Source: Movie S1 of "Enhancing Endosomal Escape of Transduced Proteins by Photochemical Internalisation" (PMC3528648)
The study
The authors use commercial reagents to bring a fluorescently labelled protein into cultured human sarcoma cells (line NFS4, from a neurofibrosarcoma of a Neurofibromatosis Type 1 patient). They combine this with a photosensitizer, TPPS4, which enters cell membranes and generates reactive oxygen species when illuminated, and compare where the protein signal lies before and after light.

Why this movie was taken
It is the live record of the light treatment. Living cells were preincubated with TPPS4 (1 µg/ml, 18–20 h), then given Atto488-labelled bovine serum albumin with the peptide-based reagent Proteoducin. Green is Atto488, the labelled protein; no other structure is marked. Single panel, widefield fluorescence with a FITC/GFP filter set. The same light excites Atto488 and TPPS4, so imaging is also the treatment. Images were taken every 2–3 s; the methods give about 150 s of illumination. One second of movie is 6 s of treatment. No clock or scale bar is visible in the frames supplied.

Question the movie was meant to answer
Does the distribution of the labelled protein within the cells change during illumination, and if so how, when and in which cells?

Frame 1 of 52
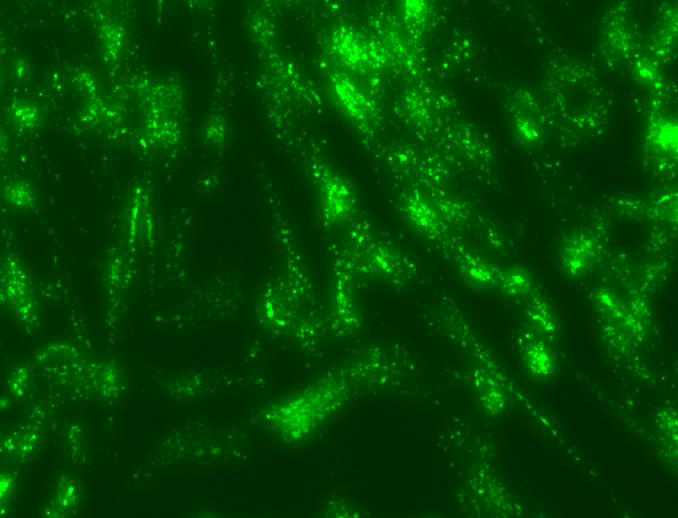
These are cultured NFS4 sarcoma cells that have been offered Atto488-labelled albumin complexed with a carrier peptide. Albumin cannot cross a membrane by itself. In other cells, such peptide complexes mostly bind the surface and are endocytosed, then move along microtubules toward late endosomes and lysosomes near the nucleus, where cargo stays cut off from the cytosol and is often degraded. TPPS4 takes a similar route: it is a hydrophilic dye that fibroblasts endocytose into lysosomes (PMC2362156), although how much sits in their membranes rather than inside them is less clear. Light makes it generate short-lived reactive oxygen, mainly singlet oxygen, which oxidises lipids and proteins close to where it forms. The experiment asks whether that damage changes where the albumin lies.

At the start of illumination the albumin is still packaged. Nearly every cell holds it as discrete puncta, sparse along the thin processes and crowded into a bright cluster in the cell body, as expected for endosomes and lysosomes gathered beside the nucleus. At upper right, puncta ring a dark oval, probably a nucleus that excludes the protein. No cell shows an evenly filled cytoplasm or nucleus; the haze around the clusters may be largely out-of-focus light. Loading varies widely between cells. Without a membrane or lysosome marker, some puncta could be complexes stuck to the cell surface or the dish.

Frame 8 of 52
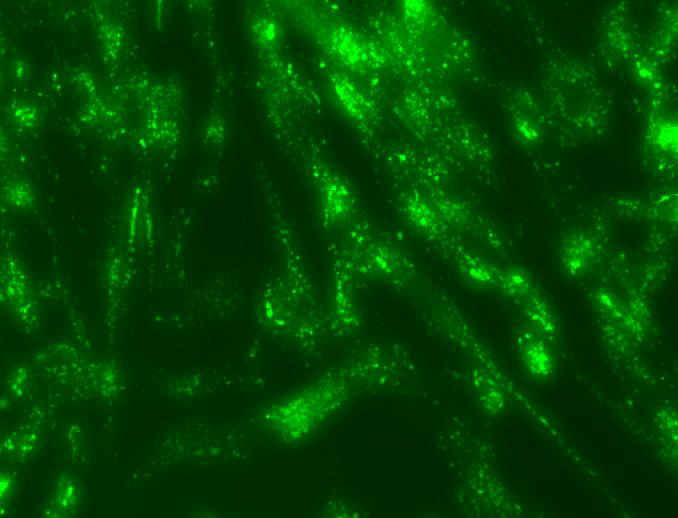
Albumin starts to leave its vesicles in several cells at once, after about 15 s of light in which most cells hardly changed. That lag suggests that oxidative damage must build up before membranes leak. In the crowded top group, a smooth glow appears between the puncta over the last few frames and nearly doubles the signal there. A fainter glow follows along the slender cell running toward lower right, outlining its process between the dots, and the curved cell at the bottom and the oval at upper right begin to haze in the last image or two. Free protein diffusing through cytosol would look like this, probably because TPPS4-generated oxidants have made some endosomal or lysosomal membranes leaky. Almost all puncta persist and keep most of their signal, so release is only partial; relief of dye self-quenching could also make a small leak look large. Defocus is unlikely, because the puncta stay sharp.

One cluster, in a cell left of the top group, acts earlier: it brightens within the first five or six images and stays bright, with a rising halo. Local release with dequenching could explain it, but so could vesicles settling into focus.

The puncta barely move during this time, so vesicle transport was already slow before any general release.

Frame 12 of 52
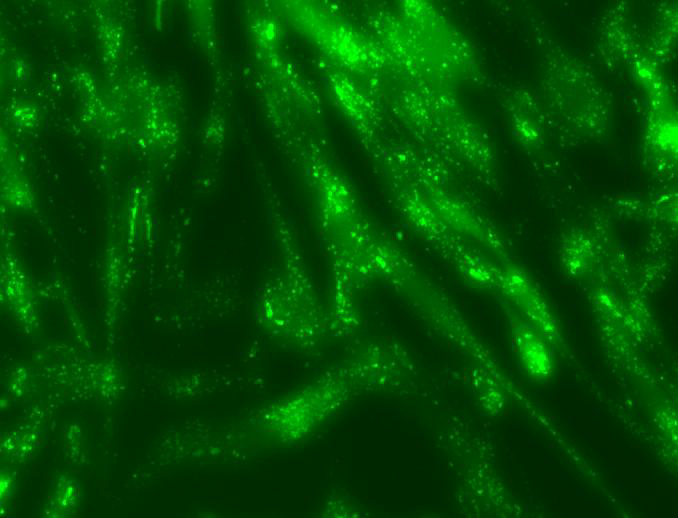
Release is now spreading to nearly every cell within roughly ten seconds, so the whole field is crossing into leakage almost together. The branched cell at the centre fills between its perinuclear puncta and its branch point, and then more strongly along the process toward lower right. Just to its right, an elongated cell develops a smooth glow that extends down its length, and the top group brightens further. The broad upper-left cell and the rounded cell left of the branched cell also rise. The gaps between cells stay dark, so albumin diffusing within each cell's cytosol fits better than a general rise in background.

The first individual puncta now disappear from one image to the next without returning, as expected if a single vesicle's membrane fails suddenly. Most puncta persist, with slightly less signal, so either only some vesicles have leaked or each has lost only part of its cargo. Relief of dye self-quenching could also make a small release look large.

The haze in the upper-right oval deepens until its dark centre has vanished. Albumin is large for passive passage through nuclear pores, so this may be cytosolic signal above and below the nucleus; dye-bearing fragments could also enter it. The small clustered cell beside it still holds sharp puncta and only begins to glow, so it lags a little behind.

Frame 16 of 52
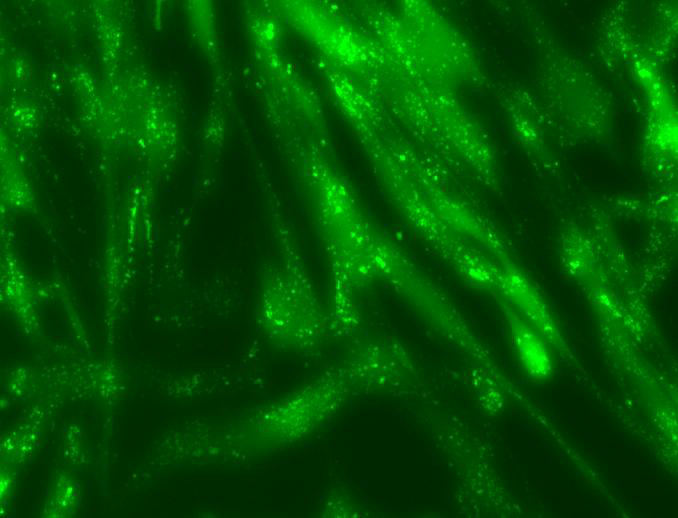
Albumin release is now general, and vesicles empty at their fastest. Many separate puncta disappear from one image to the next, several times as many per image as before, and about a quarter of the bright starting puncta have lost more than half their signal. The smooth overall rise in each cell is therefore probably the sum of many single-vesicle failures at different moments, with slower dimming of others beside them. The rounded cell left of the branched cell, already half filled, gains an even glow while its puncta lose contrast, and the broad upper-left cell does the same. The small clustered cell beside the upper-right oval now looks softer, and its slender body starts to glow. The flat cell at lower left lags: its dots fade a little but its haze does not increase.

The upper-right oval has reversed: its centre, the darkest part of that cell at the start, is now brighter than its surroundings. Similar smooth, puncta-poor zones are the brightest parts of the branched cell and its right-hand neighbour. Nuclei taking up albumin or dye-bearing fragments would do this, but a thicker cell body would also look brighter in widefield. Many puncta still remain, so release is incomplete. The dark gaps between cells suggest that plasma membranes are not leaking grossly.

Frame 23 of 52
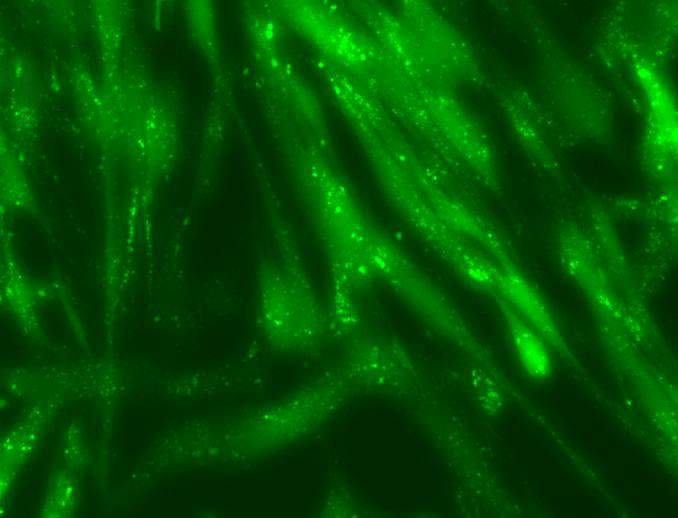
Albumin has nearly finished filling most cells, and vesicle emptying now dominates: the typical bright punctum falls from about two-thirds to less than half of its starting signal. In the rounded cell left of the branched cell and in the broad upper-left cell, puncta fade into a glow that is already close to its maximum and rises only slightly. Many individual puncta still vanish between one image and the next at scattered positions, which bleaching would not do, so vesicles are failing one by one. Others dim gradually, through slow leakage, bleaching or both. The diffuse signal may stop rising because newly freed albumin spreads through a whole cell while free dye bleaches.

A few cells still fill clearly. At right, a slender strip beside the punctate cell turns from scattered dots into a continuous band, probably another cell or process filling with freed protein. The curved cell at the bottom also gains glow. The upper-right oval loses nearly all its dots and stays brightest at its centre, but nuclear entry remains unproven.

Not every deposit responds equally: the small cluster beside the branched cell's long process keeps about two-thirds of its punctate signal, with little haze. It may hold little TPPS4 in its vesicles, or be complexes stuck outside a cell. The brightest puncta at the branch point also persist.

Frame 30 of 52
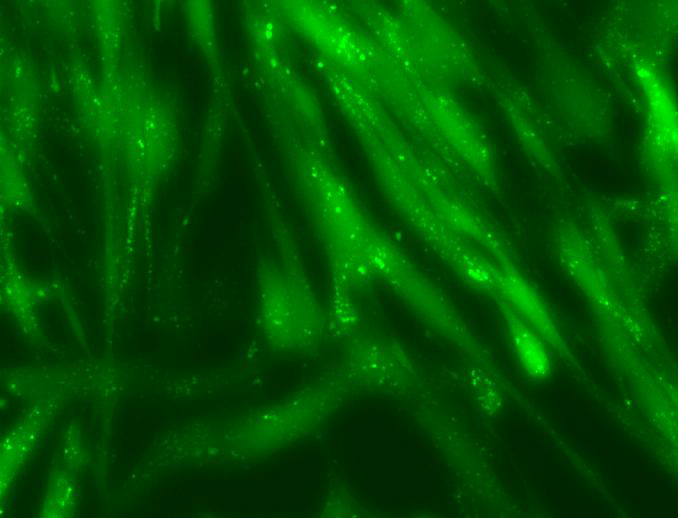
Albumin release has slowed: most cells are filled, and what continues is the loss of residual vesicle signal. The small clustered cell beside the upper-right oval changes most, its crowded dots thinning into a continuous spindle-shaped glow. The rounded cell left of the branched cell and the horizontal cell at lower left also lose fine puncta and look smoother. In the branched cell the diffuse signal is flat, and in the top group it already declines slightly, so further release is probably offset by bleaching. Individual puncta still vanish within one image, but less often, partly because fewer remain. Where puncta dim slowly without added haze, bleaching alone could explain the loss.

A punctum's starting brightness does not predict how long it lasts: bright and faint ones are lost at similar rates. Survival seems to depend more on where the deposit lies, because clusters at the branch point and in the right-hand neighbour persist while those in the rounded cell go. These may hold aggregates that cannot escape, or little TPPS4. The cluster beside the long process now starts to soften, with dimmer dots but no clear rise in haze. The filled cells keep their outlines and show no sudden loss of glow, arguing against gross plasma-membrane rupture so far.

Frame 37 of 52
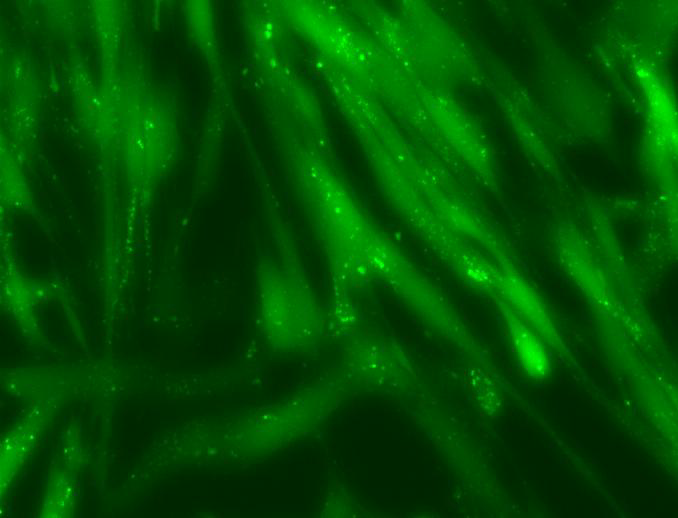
The diffuse albumin has passed its peak, and over these roughly 20 s the cells mainly lose vesicle remnants. The rounded cell left of the branched cell is now almost free of puncta, and fine dots thin further in the horizontal lower-left cell and the spindle-shaped cell beside the upper-right oval. The surrounding glow no longer rises and in most places weakens slightly, so slowly fading puncta alone are weak evidence for release; bleaching, of both free and trapped dye, probably contributes. Abrupt losses are better evidence, and they continue: two bright deposits in the branched cell's upper body lose more than half their signal, each within a single image, while dots beside them stay.

The large clusters at the branch point and in the right-hand neighbour persist. The cluster beside the long process keeps dimming slowly, without added haze. Most recognisable puncta also keep their positions, but they were equally still before release began, so this need not reflect photodamage.

Filled cells keep their outlines and the gaps stay dark, so the freed albumin remains largely inside, with no sign of gross plasma-membrane rupture.

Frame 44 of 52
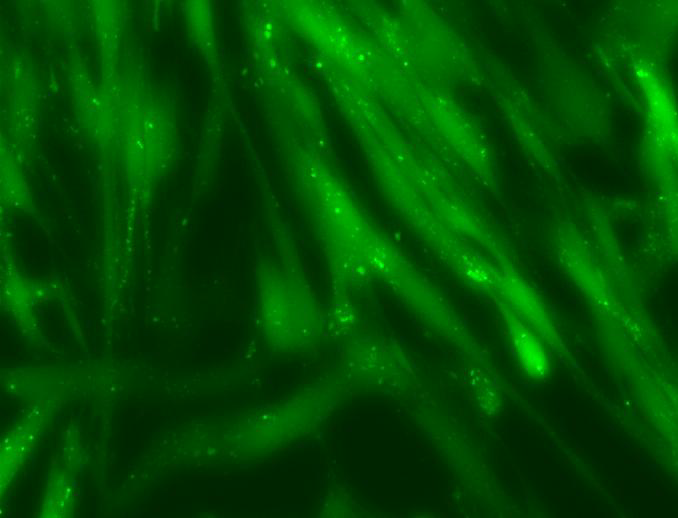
The diffuse albumin is at a plateau or declining slightly, yet single vesicles are still failing. No further cell switches from dotted to filled over these roughly 20 s. At the right end of the curved bottom cell, one bright punctum that had kept its signal since the start vanishes from one image to the next, and two smaller ones go in the same way along the branched cell's short downward process. A focus shift is unlikely, because dots beside them stay sharp. Membrane failure of individual vesicles fits best, and each load is too small to raise the cell's overall glow visibly. Other fine puncta there and in the top group fade slowly, where late leakage and bleaching cannot be separated.

The cluster beside the long process continues to soften and has lost more than half of its original punctate signal. The haze between its dots does not clearly rise, so slow leakage and bleaching both remain possible.

The large clusters at the branch point and in the right-hand neighbour still hold most of their remaining signal and their positions. They probably contain aggregated or membrane-bound cargo, or vesicles that are still intact. Filled cells keep their shape and most of their glow, so freed albumin is still largely retained.

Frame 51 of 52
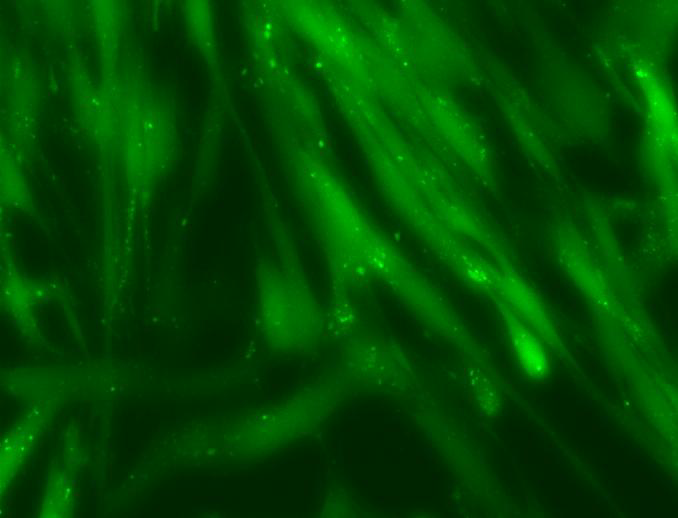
Vesicle emptying is still not finished: single vesicles keep failing abruptly, at a slow trickle, in several cells. In the branched cell's upper body, the brightest remaining punctum, which had held steady for most of the illumination, vanishes within one image near the middle of the interval. A few dimmer ones nearby fade or disappear at other moments, so the cell body is left smoother. Bleaching should dim neighbouring puncta gradually and together, so abrupt membrane failure fits better, probably once oxidative damage to that vesicle passes a threshold. A small focus change is unlikely, because puncta at the branch point stay sharp and the lost ones do not return.

Isolated bright puncta also disappear in the same way in the top group and in the broad upper-left cell, without clear added haze. The diffuse glow itself dims by a few per cent in most cells, as slow bleaching would do.

The clusters at the branch point and in the right-hand neighbour persist, so release remains incomplete. The cluster beside the long process has faded to about a third of its starting punctate signal, with a few dots left at its upper end. Most cells now hold albumin diffusely, with dark gaps between them, and the freed protein is still largely retained. Whether it entered nuclei remains unresolved.

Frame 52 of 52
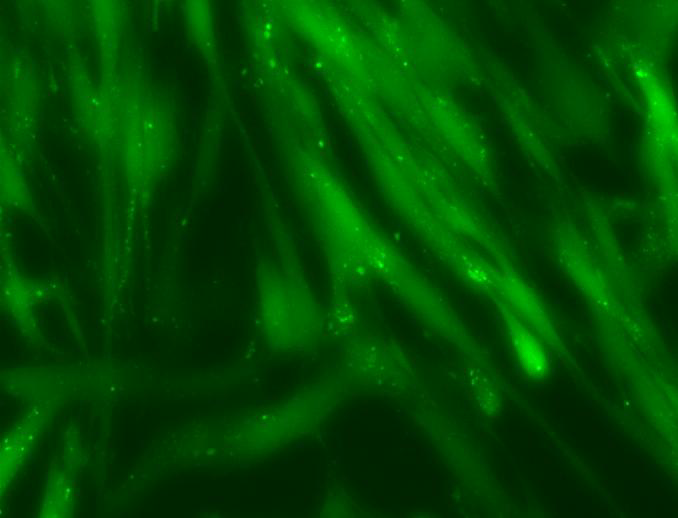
The cells show no clear further albumin release in this last step of a few seconds. The clusters at the branch point and in the right-hand neighbour keep their puncta, as do the few dots left in the cluster beside the long process, and the diffuse albumin in the filled cells stays at about the same level within the same outlines. The branched cell's upper body remains smooth.

Over the whole treatment, most cells went from packaged to largely diffuse albumin. They started within about ten seconds of each other after a shared lag, and filled over roughly 30 s. Many vesicles failed abruptly and singly, from the first filling until almost the end, while others faded slowly or never emptied. Oxidative rupture of TPPS4-loaded endosomes and lysosomes is the likeliest cause, but this movie has no illuminated cells without TPPS4 to exclude an effect of light on the dye or carrier alone. Retained albumin argues against gross plasma-membrane rupture so far, but does not show that the cells will survive.

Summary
The cells take up Atto488-albumin, probably by endocytosis, and TPPS4 is known to enter lysosomes by the same route (PMC2362156). Light makes it produce reactive oxygen, which can damage the surrounding membranes and free their cargo. Times here assume about 3 s per frame.

At the start, albumin was punctate in nearly every cell and the puncta hardly moved. After a lag of about 15 s, the top group began to fill, and by about 25 s nearly all cells had followed. Most reached half of their final diffuse glow between about 25 and 40 s. The glow levelled off at about 60–75 s and then declined slowly, probably through bleaching. Puncta were lost fastest between about 35 and 65 s, and the typical bright punctum fell below half of its starting signal. Many vanished singly, each within one image, and such losses continued at a falling rate until almost the end. Some clusters never emptied. Filled cells kept their outlines and most of their albumin signal, so gross plasma-membrane rupture is unlikely.

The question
Yes: during illumination, the labelled protein changes from mainly punctate to mainly diffuse within cells. Frame 1 shows the packaged state, frame 8 the first release, frames 12–16 its spread and frame 23 the nearly filled state, which persists to frame 52. Most cells respond, and nearly together. The cluster beside the long process loses its puncta late and slowly, without clear haze, and puncta persist at the branch point and in the right-hand neighbour.

The movie answers whether, when and in which cells clearly. It answers how only partly: single-vesicle rupture by TPPS4 fits best, but there is no vesicle marker or illuminated control without TPPS4, and dequenching and bleaching prevent measuring the released fraction.

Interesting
1. Vesicles fail one at a time and abruptly. Some puncta hold a steady signal for over a minute and then vanish within one image, while dots nearby stay; sudden appearances are very rare. Starting brightness does not predict survival. This could mean a damage threshold for each vesicle, with resistant deposits holding aggregates or little TPPS4. The abrupt losses are certain; their cause is not. Imaging faster with galectin-3, which binds ruptured vesicles, and a lysosome marker would test it.

2. Filled cells show no dark nuclei, and the upper-right oval, dark in frame 1, becomes the brightest part of its cell by frame 16, filling at nearly the same pace as its surroundings. Intact albumin lies just above the 40–60 kDa often quoted for easy passage through nuclear pores (PMC9437005), so this could mean degraded fragments, damaged pores or only a thicker cell body. I am unsure. Confocal sections with a DNA dye, plus a gel for albumin fragments, would distinguish these.

3. Cells under the same light share a lag and then start within about ten seconds of each other. Near-synchrony despite very different albumin loading suggests that light dose, not cargo, sets the timing. A shared damage threshold would explain it, but a similar TPPS4 load in all cells is only assumed. Changing the light intensity should shift the lag in proportion; measuring each cell's TPPS4 in its red emission, and adding a singlet-oxygen quencher, would test the mechanism.

